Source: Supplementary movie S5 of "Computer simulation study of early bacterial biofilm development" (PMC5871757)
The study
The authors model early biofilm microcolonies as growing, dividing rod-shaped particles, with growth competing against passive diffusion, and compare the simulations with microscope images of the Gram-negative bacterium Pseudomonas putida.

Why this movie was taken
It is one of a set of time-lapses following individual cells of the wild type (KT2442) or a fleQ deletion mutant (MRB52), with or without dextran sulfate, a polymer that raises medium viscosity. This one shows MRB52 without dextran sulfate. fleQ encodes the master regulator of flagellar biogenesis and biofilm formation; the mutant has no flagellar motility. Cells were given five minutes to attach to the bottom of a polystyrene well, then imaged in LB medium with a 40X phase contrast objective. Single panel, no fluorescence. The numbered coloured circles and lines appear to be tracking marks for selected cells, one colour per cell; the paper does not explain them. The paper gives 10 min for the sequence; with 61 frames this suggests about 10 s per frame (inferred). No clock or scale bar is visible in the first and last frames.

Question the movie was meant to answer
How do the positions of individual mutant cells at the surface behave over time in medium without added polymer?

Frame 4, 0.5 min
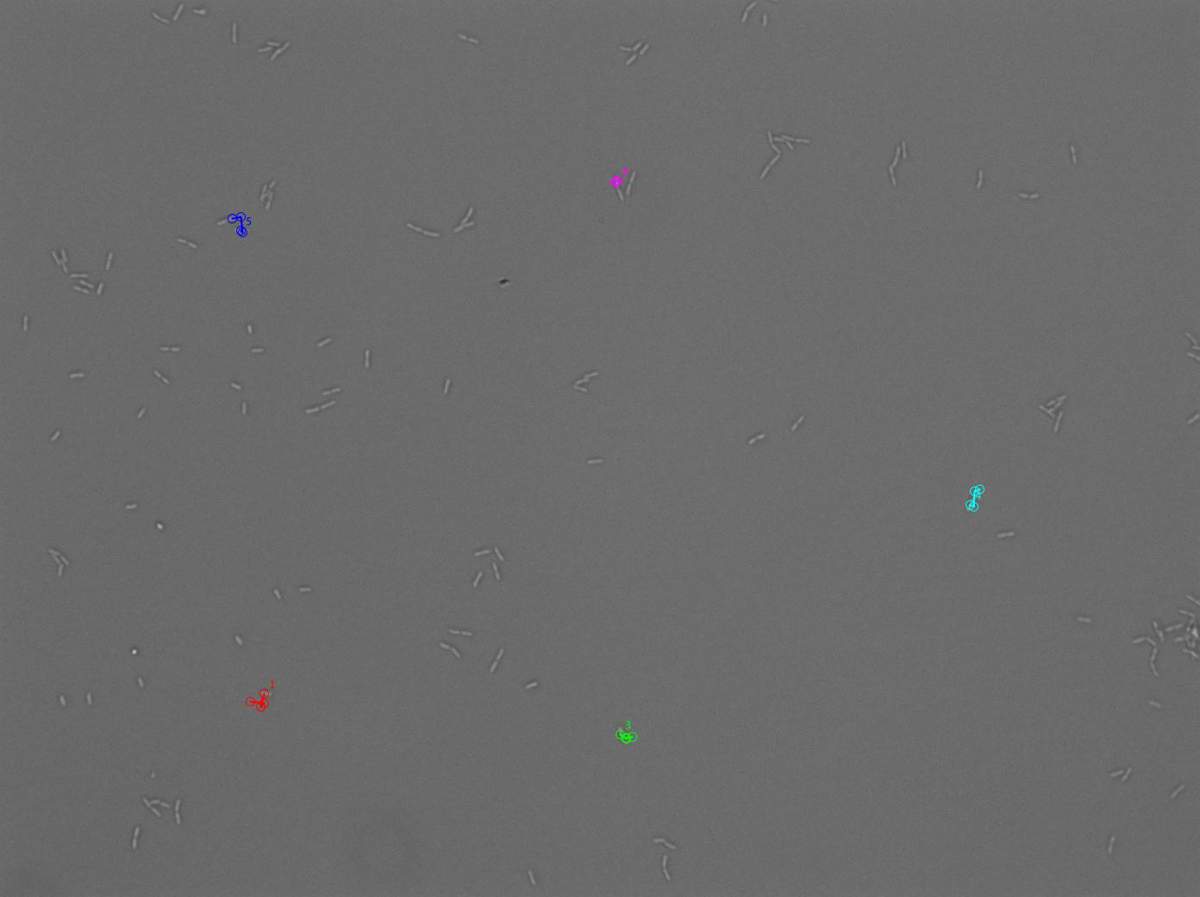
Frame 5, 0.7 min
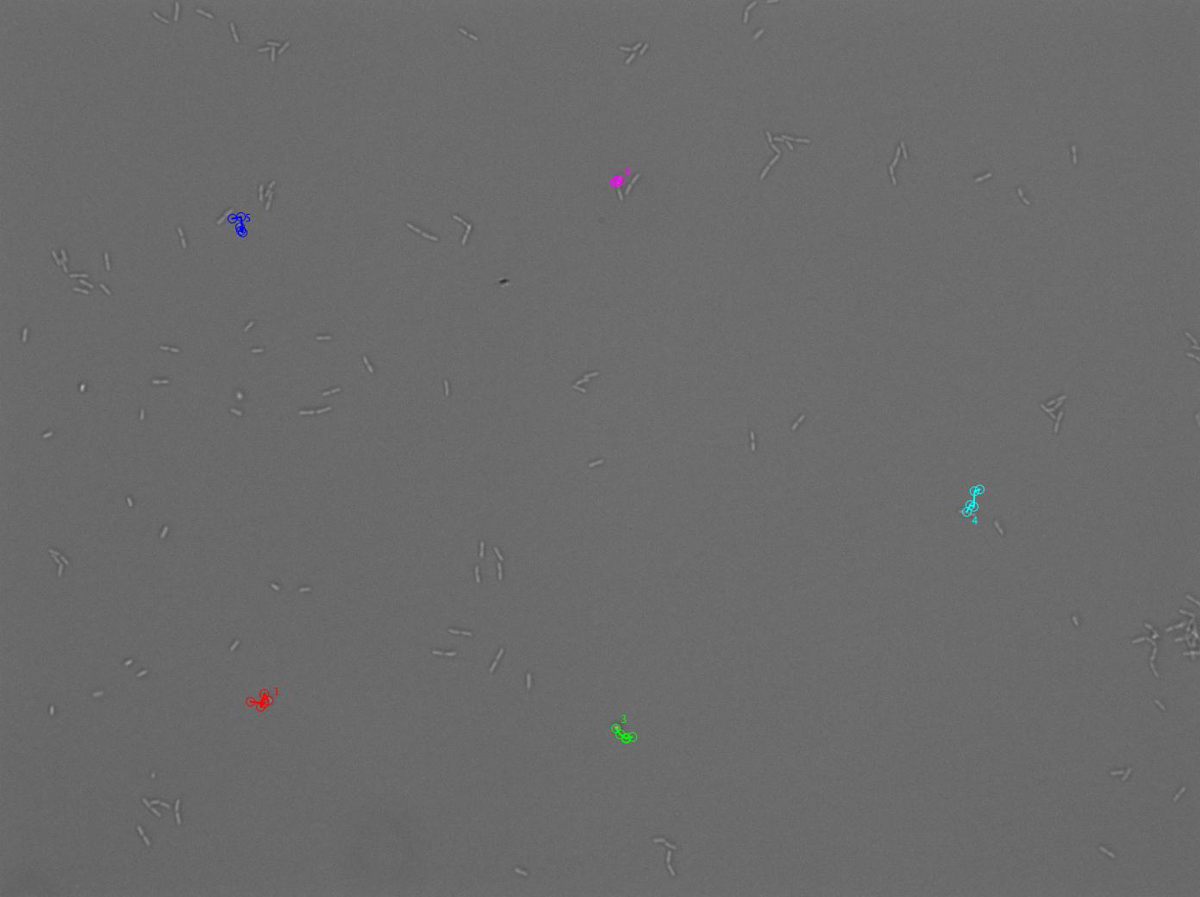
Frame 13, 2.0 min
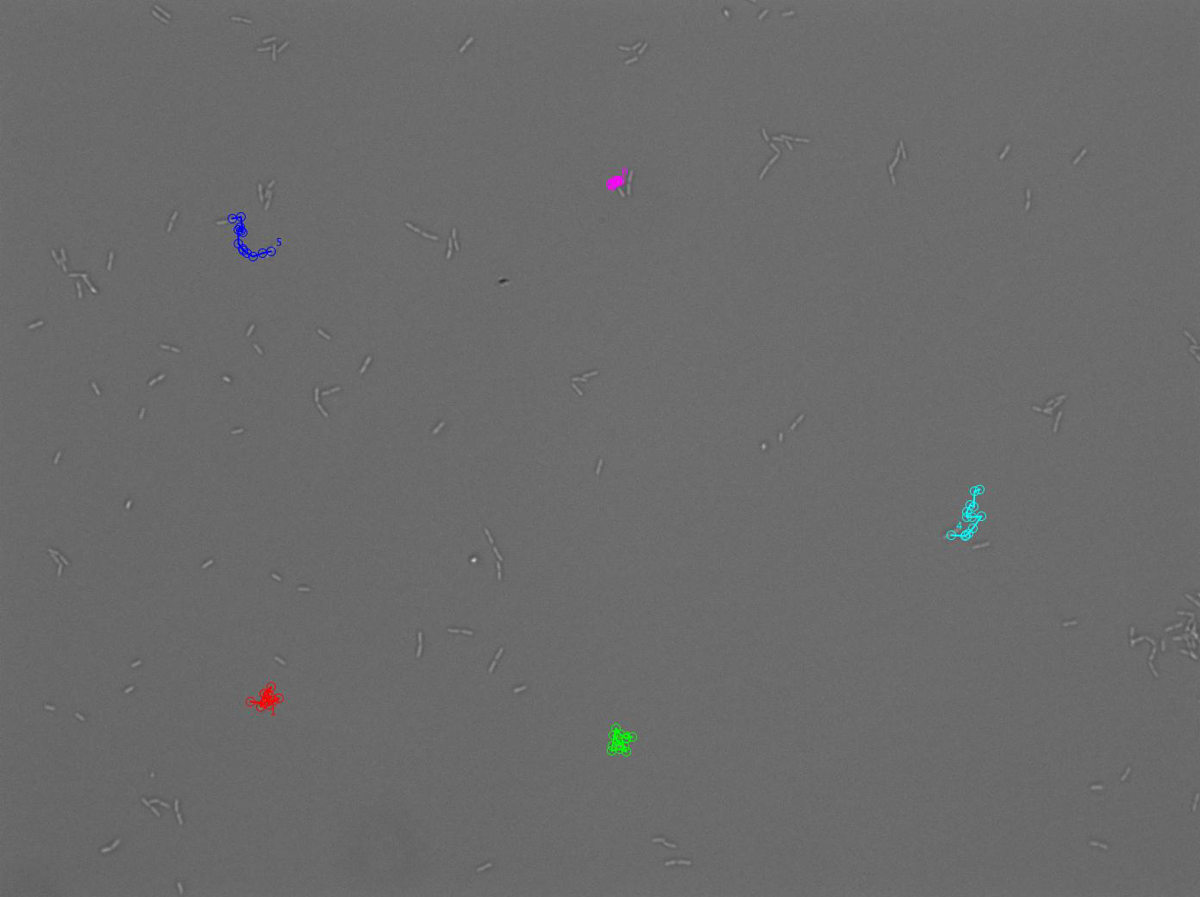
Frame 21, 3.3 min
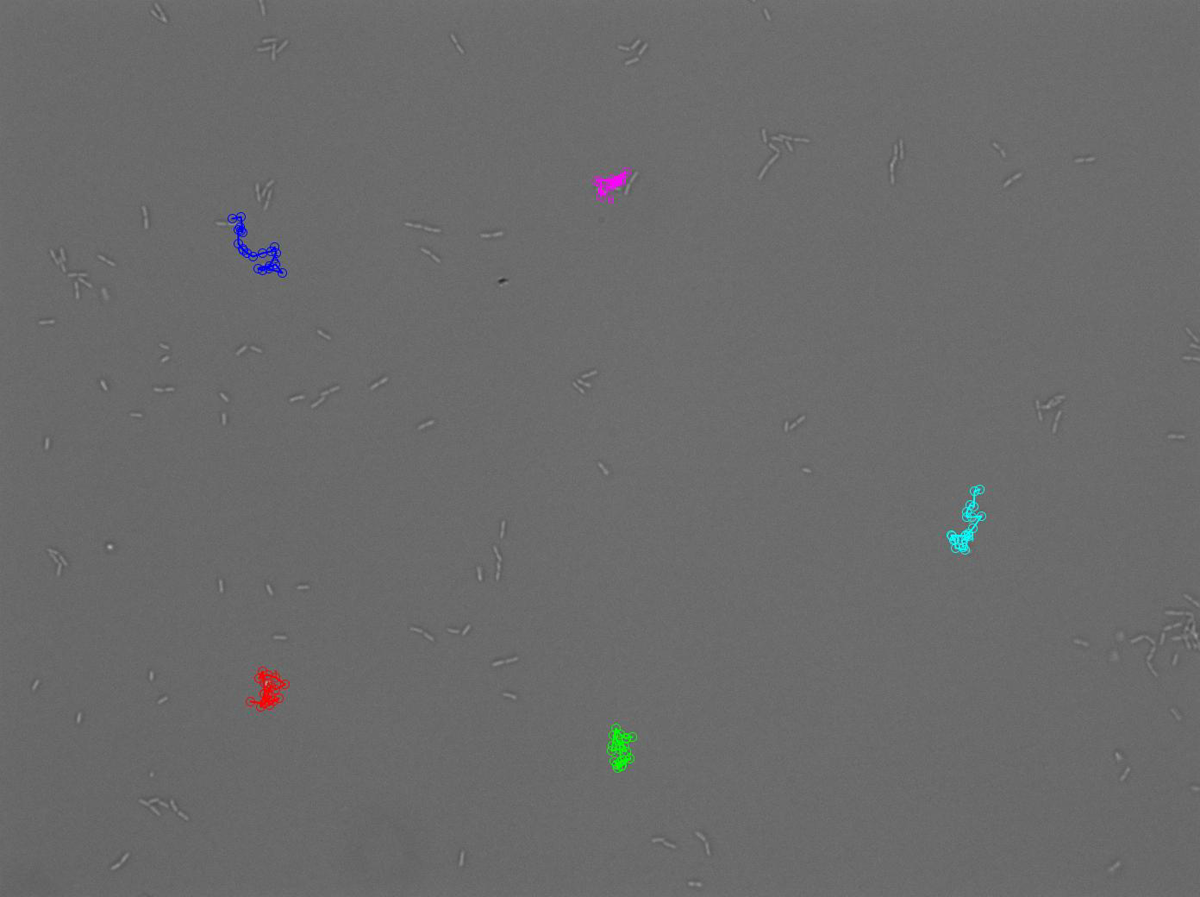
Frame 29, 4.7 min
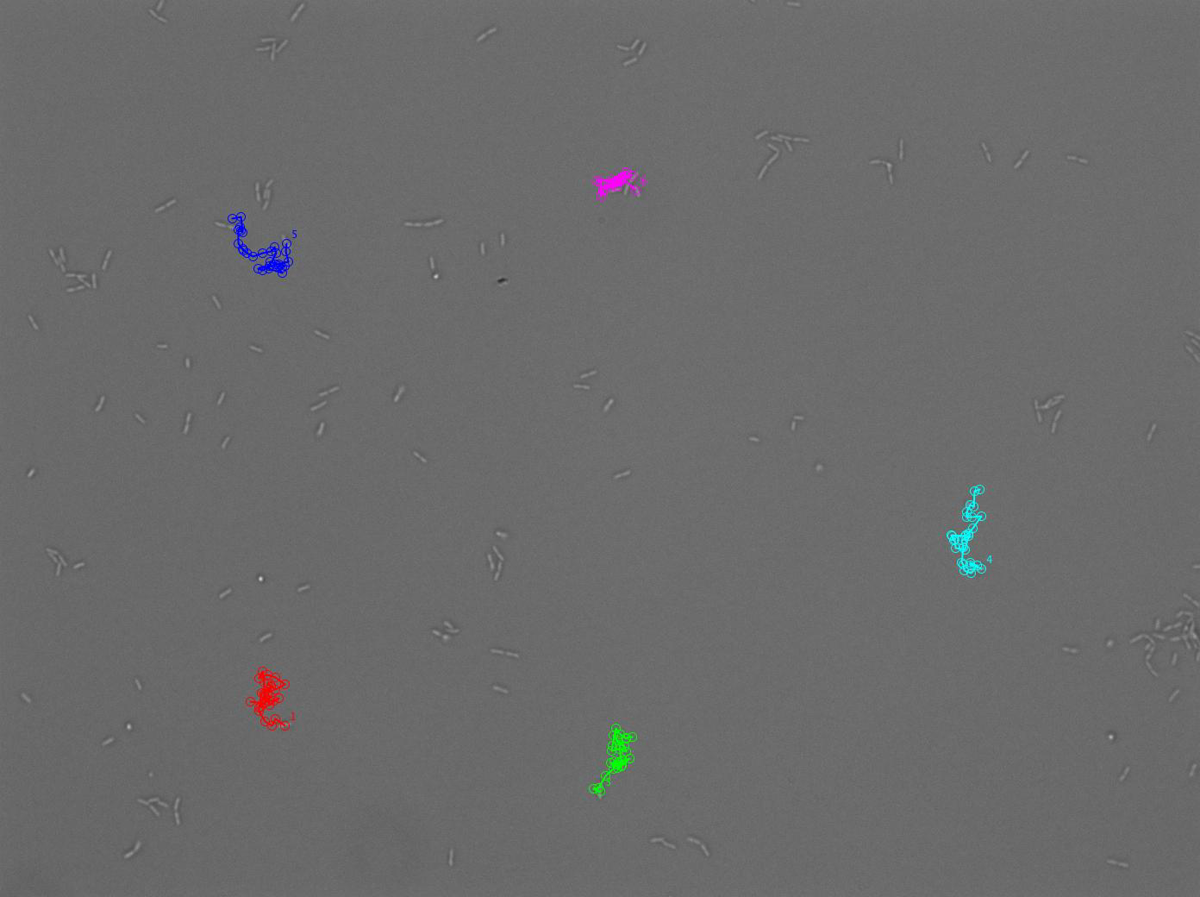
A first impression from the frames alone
A newly separated cell repeatedly stands on end at one spot for three minutes, then leaves. Seen: after the waisted pair parts, one short cell alternates between lying flat and appearing as a compact bright dot (about 1.7, 2.5, 3.7, 4.2 and 4.7 min), staying within about a rod length. By 4.8 to 5.0 min it shifts away. Tracked cells make steps nearly that large every ten seconds. Inference: one pole is tethered to the plastic, so thermal motion tips and turns the cell without moving it until the tether fails. It is a better tether candidate than any tracked cell, and raises the question of whether the sticky pole is the old pole or the one just made by division.

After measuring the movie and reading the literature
A tumbling bacterium, not one tethered by its end
One short mutant bacterium stands on end in 6 of 20 frames over about three minutes, but at places up to about two cell lengths apart and with neither end held still, so it looks like a loose cell jostled by heat rather than one tied to the plastic.

First, what failed: the tether claim needs one end to stay still, and in this one cell it does not. Its pole ages and parentage cannot be tested, because no division is seen, and tilt cannot be checked from the side.

The event itself is partly real. A short fleQ-mutant cell left of a motionless rod becomes a compact bright spot in 6 of 20 frames (11, 16, 20, 23, 26, 29). But it was already about 20 px from its neighbour in frame 1. Its upright positions are up to 26.5 px apart, about two lengths of a flat rod. The step after frame 29 is its second largest of 32, but three others are close and one is larger.

I allowed either end to be the held one in each frame and found the best single anchor. It misses by 8.4 px. The held neighbour gives 1.4 px, four other low-motion windows 0.9-2.6 px and simulated tethered rods 1.3-1.8 px. All 16 windows of mobile cells in this movie give 8.3-25.6 px. The best six-frame stretch, 3.7 px, is also within the mobile range (2.7-6.0 px) and outside the held range (0.5-0.8 px). A tether shorter than six frames was not tested.

Standing up is mostly a property of moving cells here: 105 of 111 bright spots were in moving detections and 3 in stationary ones. None occurred in S6 or S4, even with brightness scaled to each frame. S3 loses contrast and cannot serve; S2 was only viewed. The cause, thermal tumbling of an unattached rod, is inferred.

Several measurements lean the other way. The cell is at the compact edge of the mobile group: only 1 of 16 windows has a smaller anchor error or spread, and 2 have a lower displacement exponent. Against free walks its spread has P=0.09. It stood up in 6 of 20 frames, against 66 of 1295 for isolated moving single rods, although 2 of 16 mobile windows also have six or more compact frames. It was picked because it looked unusual, so these figures are weak, but a long, loose tether stays possible at about 5%.

The source paper reports clear Brownian diffusion of this mutant, and its Fig. 6B shows displaced cells and a few round marks. The nearest earlier paper opened reports the same loose behaviour on polystyrene. Nothing of biological substance is left as new.

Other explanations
1. One pole fixed directly to plastic, then failing: about 2%. For: repeated upright views and second-largest step after the last one. Against: the fixed-pole test failed in the full window and in every 6-frame window; dots 26.5 px apart; same step size before and during. A tether lasting under 6 frames was not tested. 
2. Loose confinement by a long flexible tether or weak sticky patch: about 6%. For: MSD levels near 150-210 px2 at lags 3-12; low-end Rg. Against: window chosen after looking; over frames 1-33 MSD reaches 618 px2 at 20 steps; nearest pole up to 22 px from the best anchor. Not excluded. 
3. A short cell that tips more than average while free: compatible with the main explanation; frequency excess is nominal because of selection, autocorrelated tilt and slightly different criteria. 
4. Different cells making the dots: about 2%; one candidate cell near the path at each frame 11-29, but 10 s sampling cannot prove identity. 
5. Drift, focus or overlay artefact: rejected; the held neighbour is flat and moves 1.0 px per step, and no overlay touches the cell.

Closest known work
Nearest, opened: PMC5026340. P. putida fleQ mutant cells on polystyrene show 'characteristic Brownian motion' and are not immobilised; no significant attachment of offspring over 16 h. Same loose behaviour; no end-on views counted there in the passages read. 
Source PMC5871757, opened: same movie, same conclusion of Brownian diffusion; no tilt analysis found. 
PMC5491521, opened: adhering bacteria on multiple tethers vibrate by tens to a few hundred nm with confined MSD; differs, as this cell ranges over two or more rod lengths. 
PMC6354740, seen in search only, not opened: rods rocking on lipid membranes, a different system. 
Left as new: only counts of end-on views in this movie, which carry no new biological claim.

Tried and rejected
Tests needed by the tether claim: (1) fixed pole: run, failed; (2) confined centre against free walks and real mobile cells: run, suggestive only, not distinct; (3) clear change on release: run, large step but not unique, and no lower mobility beforehand; (4) sister relation and pole age: cannot be run, no division seen; (5) tilt from side view or labelled adhesin: cannot be run here. 
Corrected from my first draft: S3 is not a usable control; the 29->30 step is the second largest of 32, not merely ordinary; added real mobile cells as null for the anchor test. The blue-tracked cell was first viewed by mistake. Whole-crop drift estimates fail late in the movie because of the overlay; the held rod was used instead.

